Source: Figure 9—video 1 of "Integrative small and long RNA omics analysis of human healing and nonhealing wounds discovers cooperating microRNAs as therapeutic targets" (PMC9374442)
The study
The authors sequenced small and long RNAs from human skin, acute wounds and chronic venous ulcers, then tested selected microRNAs in cultured human skin cells, singly and in combination.

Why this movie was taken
It is part of a cell growth assay. Adult human primary epidermal keratinocytes were transfected with microRNA mimics (synthetic RNAs that raise the level of one microRNA), seeded at 20,000 cells per well in 12-well plates and imaged in an IncuCyte live-cell system. Three panels, labelled at the top: left, miR-34a-5p plus control mimics; middle, miR-424-5p plus control mimics; right, miR-34a-5p and miR-424-5p mimics together. There is no control-only panel. Images are greyscale, with no fluorescent marker described. The methods give one image every 2 h; the printed clock runs from day 0, 0:00 to about day 4, 0:21. Clock and scale bar are printed sideways in each panel; the bar is probably 300 µm, as in the related still figure.

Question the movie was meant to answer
How does the keratinocyte population change over about four days in each condition, and do the three conditions differ?

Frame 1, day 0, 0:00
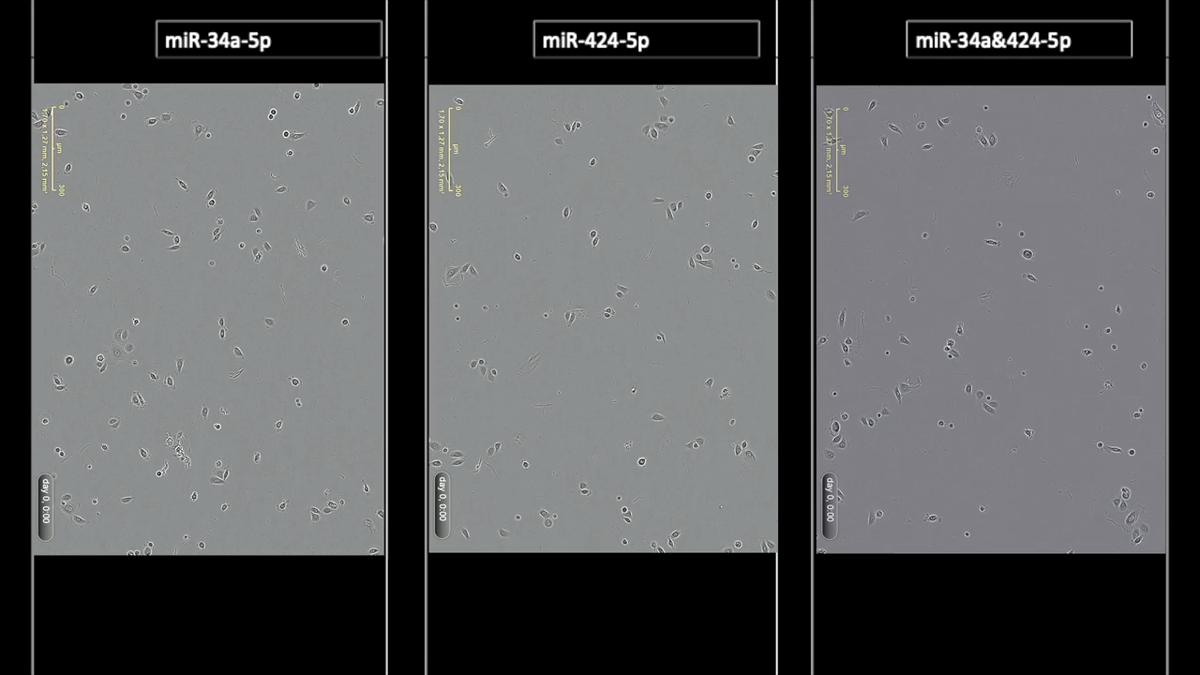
These are primary human keratinocytes, the cells that renew the epidermis and resurface wounds. In culture they grip the substrate through integrins, flatten, crawl and divide, and daughters that stay together build colonies that can merge into a sheet. The transfected mimics are expected to load into Argonaute and repress matching mRNAs. In other cells, miR-34a, a p53-induced microRNA, and the miR-15/107 family, which includes miR-424, both lower G1 drivers such as cyclin D1 and CDK6 [PMC3120797, PMC6394552]; in lung cancer cells miR-34a plus miR-15a/16 arrest the cycle synergistically [PMC3120797]. The experiment therefore asks whether raising both restrains population growth more than raising either one. Net growth will reflect division minus death and detachment, and without a control-only panel, only the three conditions can be compared.

All three populations are sparse, mostly single cells, pairs and small groups with wide bare substrate between them. Attachment is already under way: many cells are spindle-shaped or polygonal and a few are thinly spread, while compact, phase-bright round cells could be still settling, entering mitosis or dying; one frame cannot say which. Seeding at 20,000 per well predicts roughly 110 cells per 2.15 mm² field. The miR-34a field holds about 80 to 90, and the miR-424 and combined fields only about 65 to 80, so some cells probably failed to attach or settled unevenly. Later comparisons should be made against each field's own start.

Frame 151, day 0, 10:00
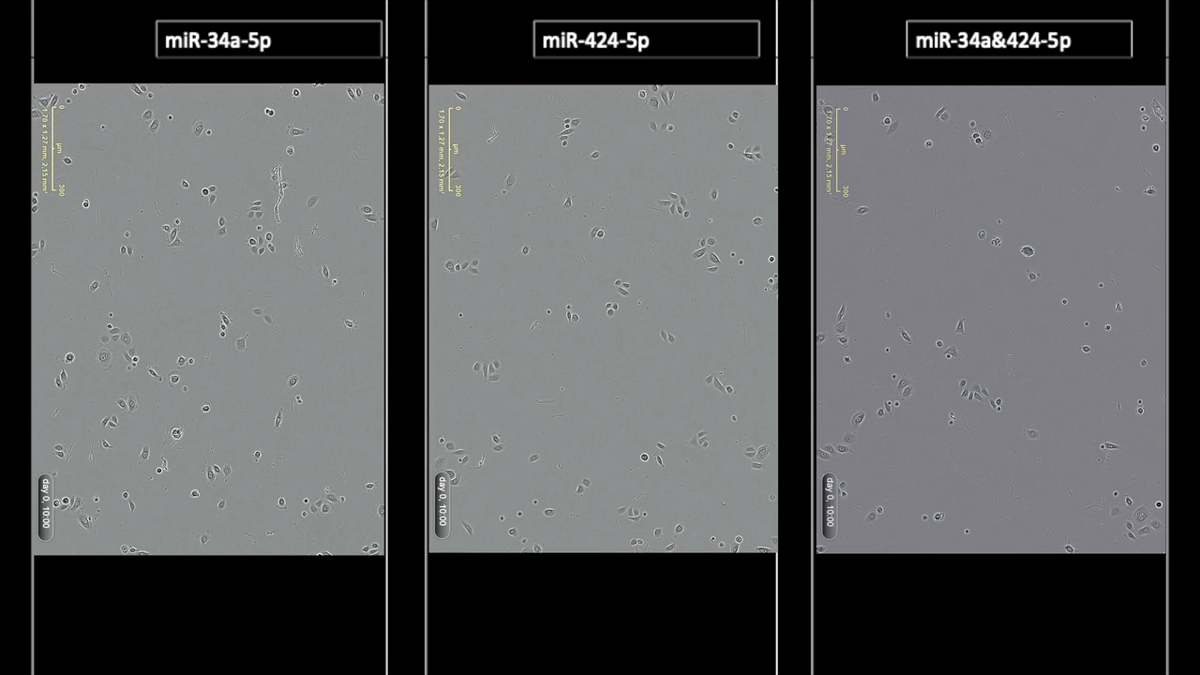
Over these ten hours the keratinocytes mainly move and rearrange. The miR-34a and combined populations hardly change in number, while the miR-424 population gains perhaps a fifth, partly in small clusters that fill in place. Cells change position and neighbours from one 2 h image to the next, as expected of crawling driven by actin protrusion and integrin adhesion turnover. In the miR-34a field, a few cells flatten into broad, thin shapes. Small, tight groups lie in all three fields, including clusters of three to six cells with miR-424 and a short chain with the combination. Some cells in them may be daughters of recent divisions and others cells that met, since 2 h sampling can miss a mitosis, which usually lasts about an hour.

That timing also refines the earlier reading of round cells: one with miR-34a and a large one with the combination stay round and almost fixed in place throughout, too long for normal mitosis. They are probably poorly spread, damaged or arrested. With bare substrate still abundant, crowding is unlikely to limit growth, but ten hours is too short to separate the mimics' effects from recovery after plating.

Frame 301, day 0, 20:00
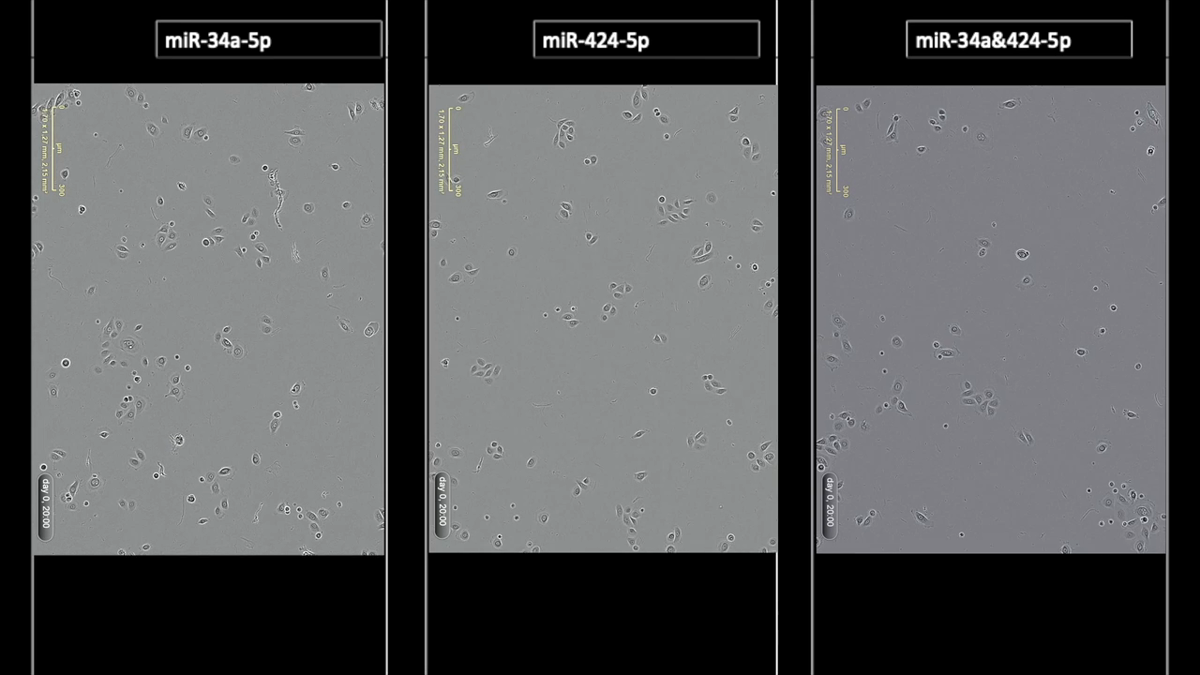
The keratinocytes are building small colonies by combining division with cell contact, and all three populations are now slightly above their starts: by roughly a quarter with miR-424, and by about a sixth with miR-34a and with the combination. With miR-34a, compact bright doublets appear at about 16:00 and 18:00 and are gone from those spots by the next 2 h image. That brevity fits the end of mitosis, when daughters are still round before they respread, so some cells probably still divide despite the mimic; two rounded cells meeting by chance remain possible.

With miR-424, a few of the earlier clusters now hold more cells. With the combination, cells gather into a tight central group and denser patches near two edges, while much of the field stays bare, so division, crawling and entry from outside the field cannot be separated.

Several miR-34a cells are broad and thin, which could reflect strong spreading, early differentiation or cell-cycle exit. The persistently round cells with miR-34a and the combination remain in place, strengthening the case against ordinary mitosis.

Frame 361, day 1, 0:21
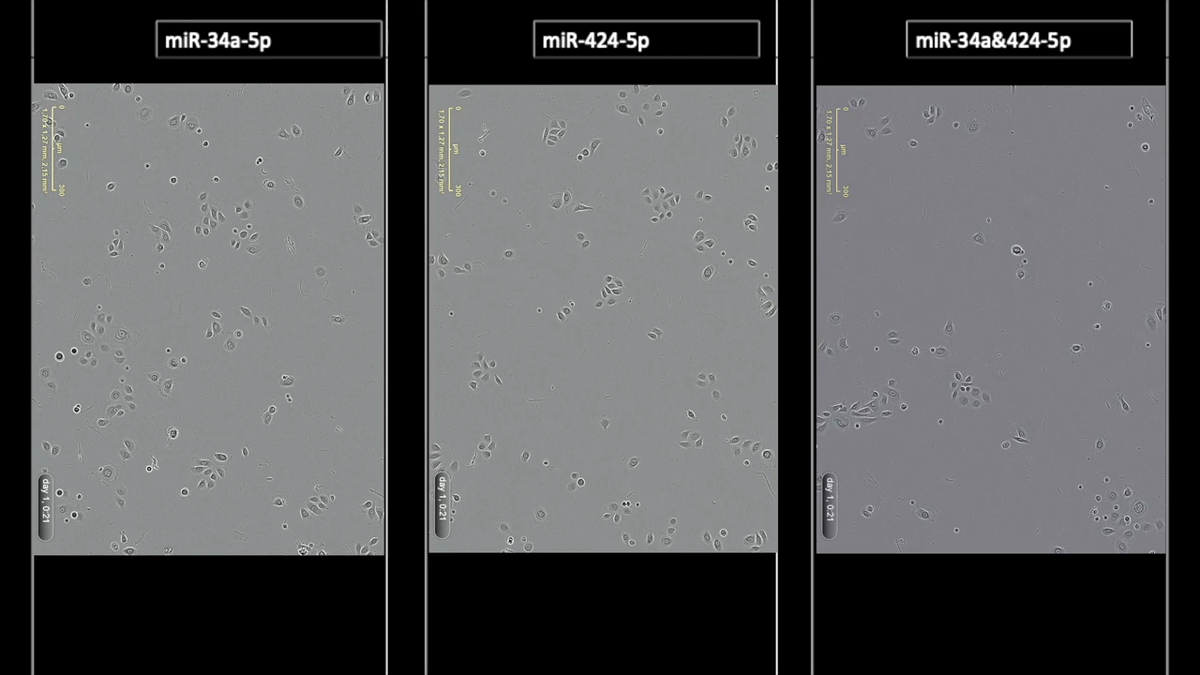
The keratinocytes are now gathering into colonies in all three conditions, faster than division alone would easily explain. With miR-34a, separate small groups in the lower field become one colony of about nine cells, mostly in the last two hours. Dividing keratinocytes typically need about a day per cycle, so crawling and contact must contribute, probably stabilised by E-cadherin junctions.

With miR-424, several clusters enlarge and tighten, including the central one, where incoming neighbours and new daughters cannot be told apart. With the combination, cells near one edge line up into a dense, elongated band while much of the field stays bare. Compact bright cells appear within its central group at 22:00 and are less conspicuous at 0:21, so some may still be dividing.

Isolated bright round cells remain in the miR-34a field, suggesting poor adhesion or damage in some cells, and small round cells also collect in the combination's lower corner group. After one day, the population is up by about half with miR-424, a quarter with miR-34a and a fifth with the combination. All three are slower than a doubling per day, and fields this small cannot yet rank the mimics firmly.

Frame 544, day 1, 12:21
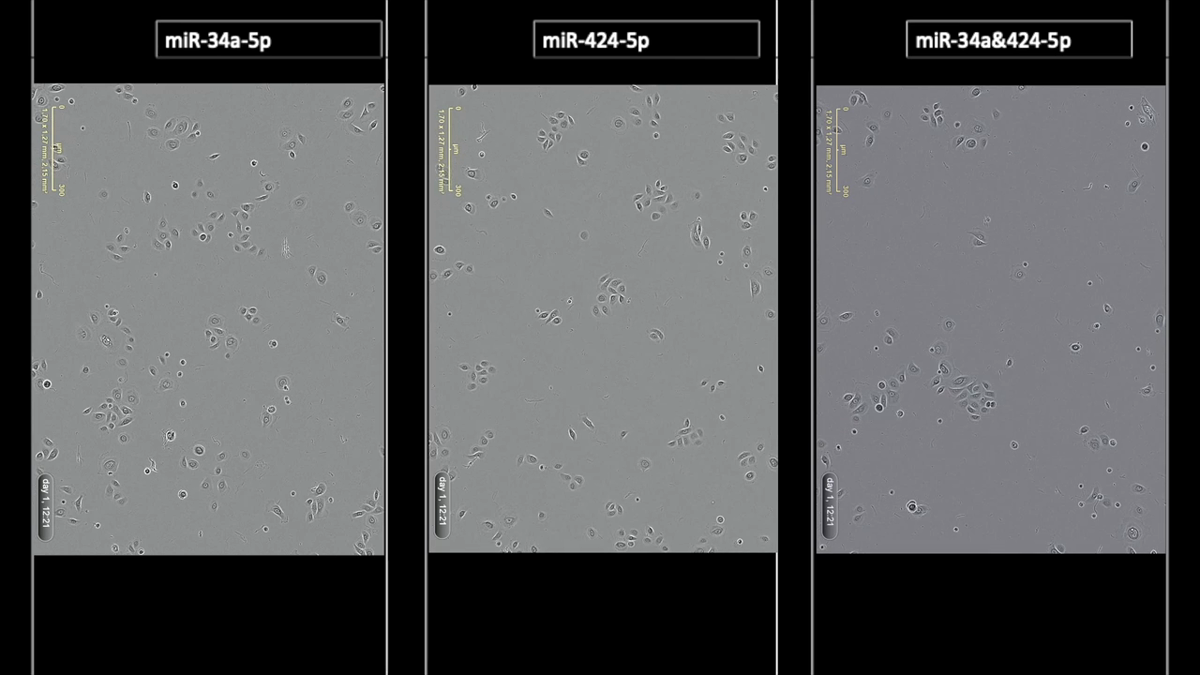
The keratinocytes mostly reorganise their colonies over these 12 hours, while each population grows slowly, by roughly a sixth. With miR-34a, the colony of about nine cells gradually loosens and spreads apart, while cells to one side of it draw together into a new tight group, mainly after 8:21. The contacts I credited to stabilising E-cadherin junctions were therefore still reversible, and crawling can overcome them.

With miR-424, the central and upper clusters largely keep their positions and cohesion. With the combination, the edge band breaks up as the neighbouring central group enlarges, consistent with cells moving inward, while the lower corner group thins by dispersal, exit or loss.

The large round cell with the combination disappears from its spot between 8:21 and 10:21, and a similar one appears near the lower edge, probably a weakly attached cell drifting there. One miR-34a cell stays round and fixed for all 12 hours, far longer than normal mitosis. At about a day and a half, expansion this slow would fit slowed cycling, but recovery from transfection remains possible.

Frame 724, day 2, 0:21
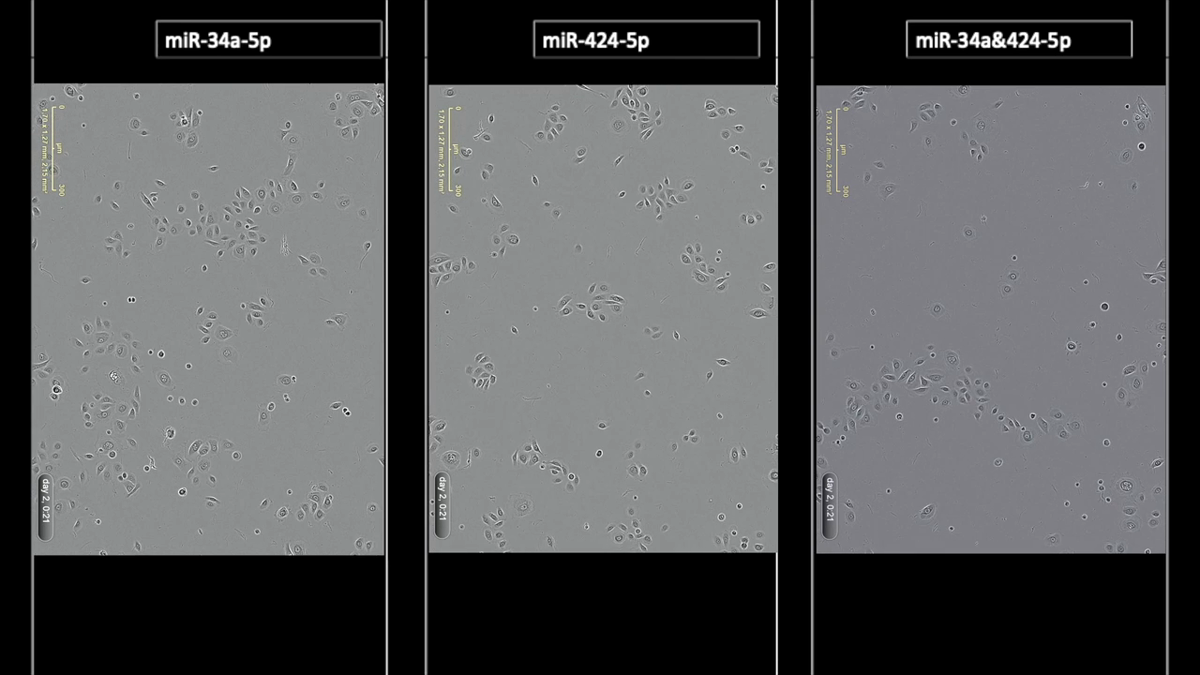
The keratinocytes expand in all three conditions over these 12 hours, by roughly a quarter to a third with miR-34a and with the combination and somewhat less with miR-424, so neither mimic, nor the pair, fully blocks the cell cycle. With miR-34a, the upper colony becomes larger and more populated, mainly late in the interval, and small cells accumulate around the lower groups. Compact bright doublets newly present at 22:21 and 0:21 resemble sister cells finishing mitosis, although crawling and entry from outside the field also add cells.

With miR-424, the central colony loosens and elongates, while new groups form near both sides. The stable cohesion noted earlier thus appears temporary.

With the combination, the central group opens into an arc that joins neighbouring cells and reaches toward the opposite side. Most of the added cells lie in this lower part of the field, so division there or entry from the side edges must accompany the crawling, while the upper middle stays largely bare. The large round cell near the lower edge disappears between 22:21 and 0:21, probably by detaching. The combined field is still the emptiest, but it also started sparse, so density alone does not show stronger restraint.

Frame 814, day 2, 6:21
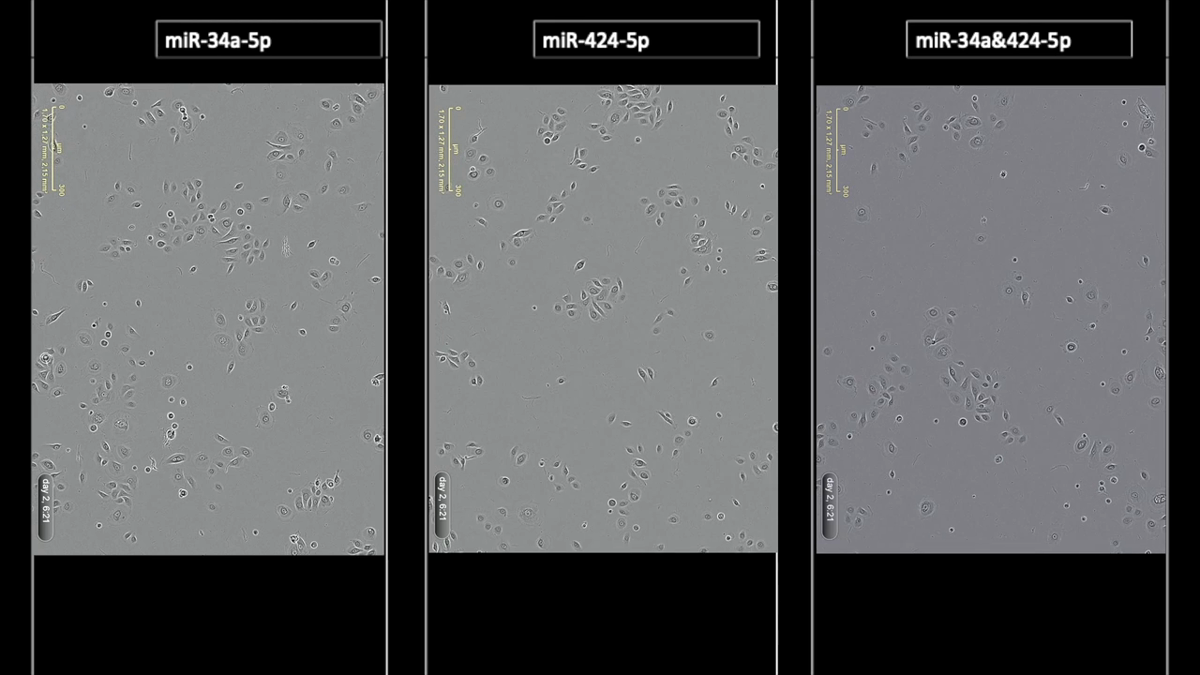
The miR-34a keratinocytes go on cycling, and one division can now be followed nearly in place. On the left side of the field, a lone cell below the upper colony rounds up at 4:21 and is replaced by a flattening pair at 6:21, as expected when a cell loosens its adhesions for mitosis and its daughters respread. This supports the view that the mimic does not fully block division. Several compact bright cells also appear in the upper colony as it spreads, but others beside a round cell fixed lower down may be damaged or dying.

The clearest gain over these six hours is with miR-424, whose population rises by about a sixth. Its central colony stretches until 2:21, then draws together again, while a lower cluster loosens. Contacts thus form and release within hours.

With the combination, the arc breaks into separate groups, including a compact one by 4:21, so the link across the field was transient. Cells also gather at the upper edge, probably partly by entry from outside the field. Any net gain here is small over this interval, and much of the substrate stays bare.

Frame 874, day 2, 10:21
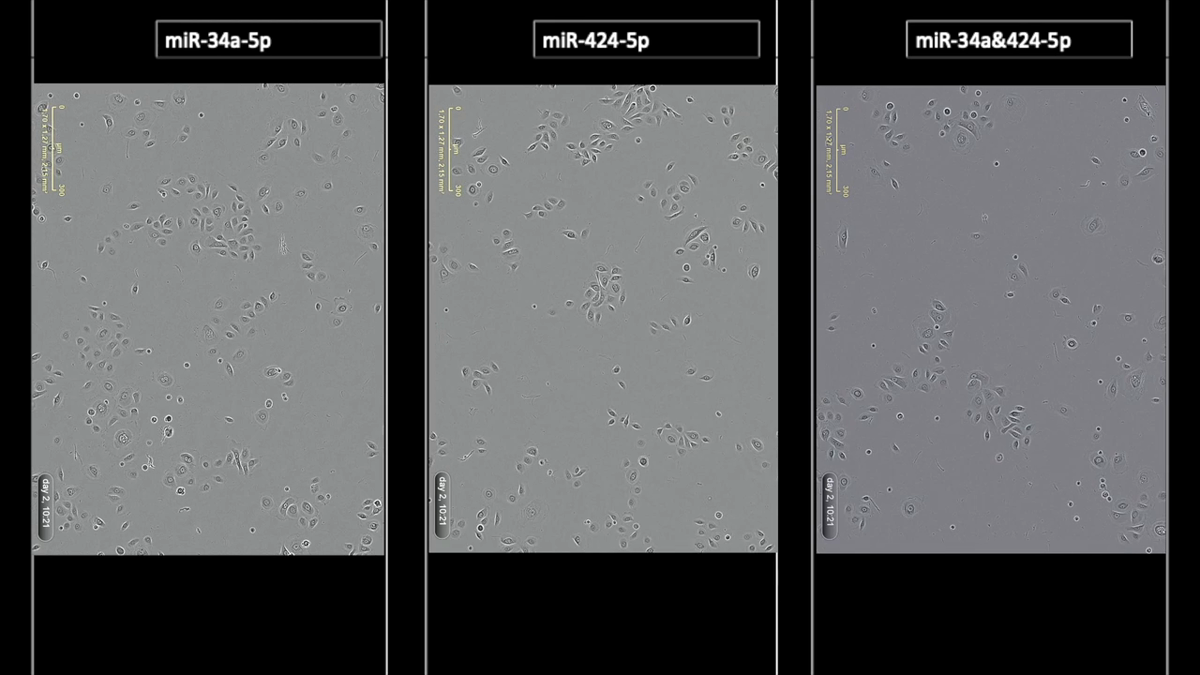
The keratinocytes mainly respread and rearrange over these four hours, while numbers creep up by about a tenth in every condition. With miR-34a, several compact bright cells in the upper colony at 6:21 are largely gone by 10:21, leaving mostly flattened cells there. That fits daughters readhering after mitosis, though individual lineages cannot be traced. The short column of round cells lower down instead stays bright and in place throughout, strengthening the damaged or dying reading.

The lower miR-34a colony opposite that column opens as its narrow, packed cells broaden, while scattered cells on the other side gather into a loose group. A few very broad, granular cells persist nearby, possibly stressed, senescent or differentiating.

With miR-424, the central colony lengthens at 8:21, then compacts again, so its members probably move against persistent but flexible contacts. With the combination, the central group remains loosely joined and cells collect at the edges. Its upper middle stays bare, which reflects where cells first settled as well as how fast they multiply.

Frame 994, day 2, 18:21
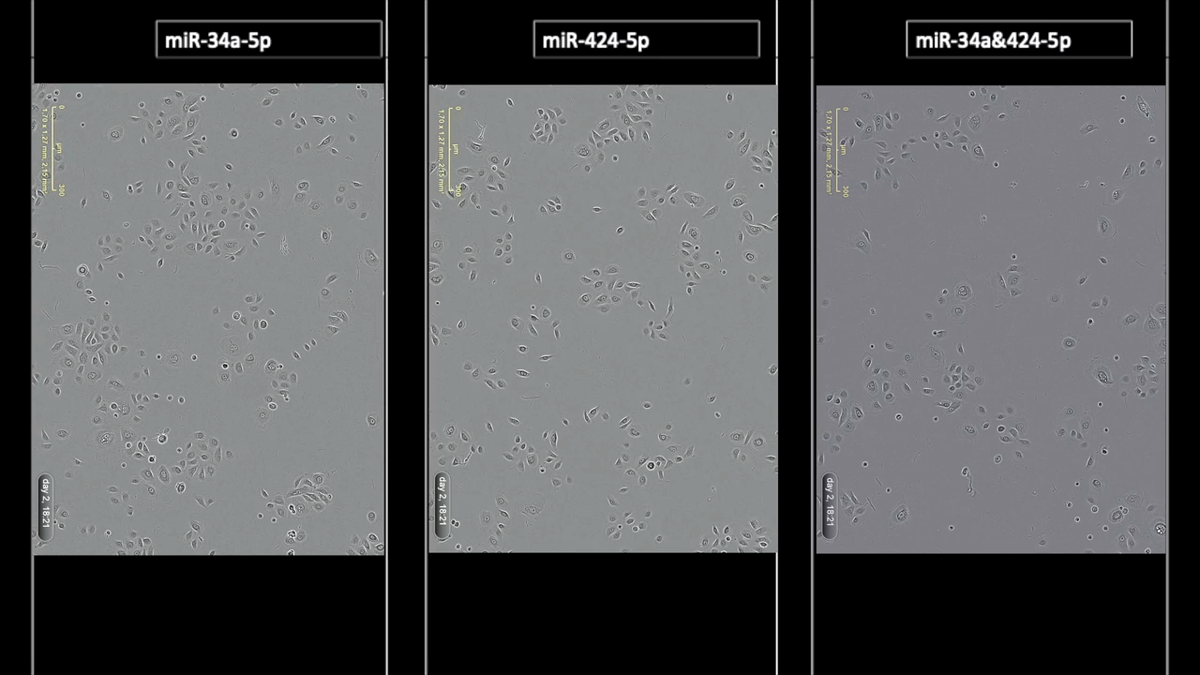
The keratinocytes are both adding cells and regrouping, with counts up by about a fifth under miR-34a and miR-424 and nearly as much under the combination. With miR-34a, the left-hand colony is joined by elongated cells from its edge side and packs tightly by 16:21 to 18:21, while cells in the lower right contract into a cluster by 14:21. Migration and contact explain most of this packing, but two compact bright doublets near the upper colony at 14:21 are gone from those spots by 16:21, consistent with continuing division. The column of round cells breaks up over the interval, so those cells are loosely attached rather than fixed, still fitting damage or death.

With miR-424, the central colony stretches and partly separates, then leaves a smaller cohesive group, as cells populate the lower field more evenly.

With the combination, one small cluster tightens while the neighbouring group thins. A few broad, flat cells stand out, possibly having left the cycle. Because the population still gains cells alongside them, the pair of mimics is not holding every cell out of division, and its thin cover owes much to a sparse start.

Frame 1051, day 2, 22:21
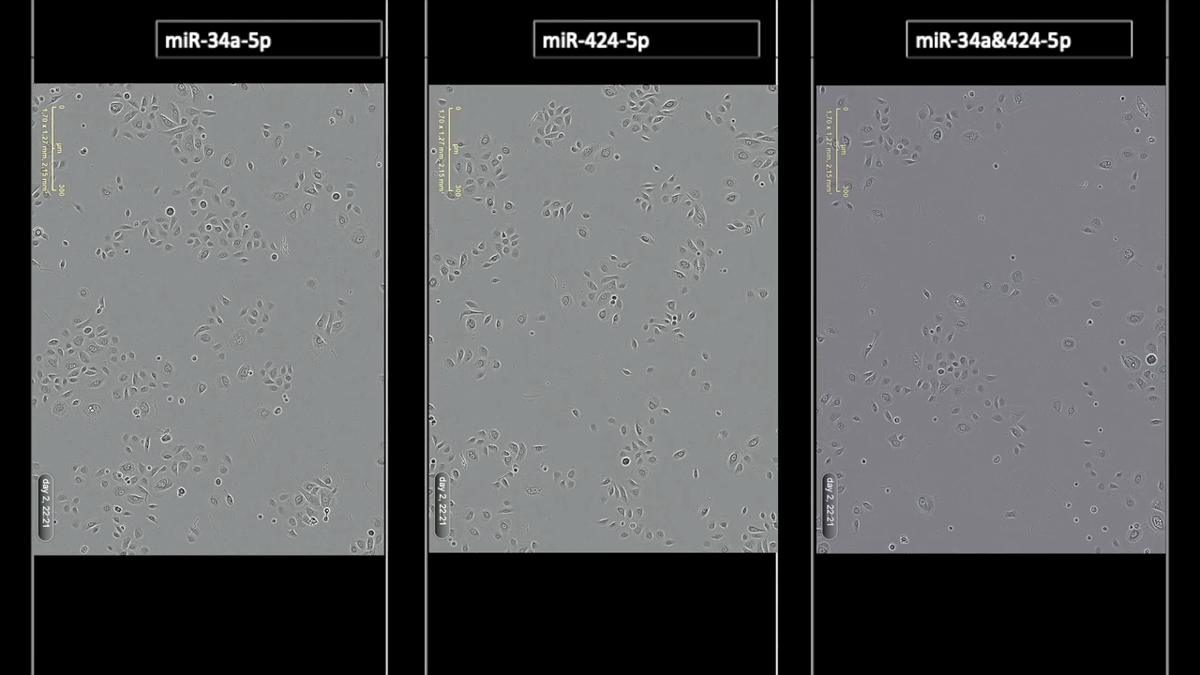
The miR-34a keratinocytes are still adding cells and spreading outward, most clearly in the left-hand colony. Tightly packed at 18:21, it loosens by 20:21 and at 22:21 covers a broader area with visibly more cells. Four hours is short for a population to grow this much by division, so crawling and recruitment of neighbours probably add to it. Two large round cells newly present in the upper colony at 22:21 could be entering mitosis, though their outcome is not yet visible. The lower-right cluster stays cohesive, while a few broad, granular cells persist among smaller ones, so the population remains mixed.

With miR-424, compact bright cells in the upper colonies at 20:21 are gone from those spots by 22:21, consistent with some division. The central colony thins as cells gather in the lower field.

With the combination, the central group persists with a few compact bright cells, so division may not be fully blocked, but no clear net gain follows. A large round cell appears near one edge at 22:21, either mitotic or weakly attached and drifting.

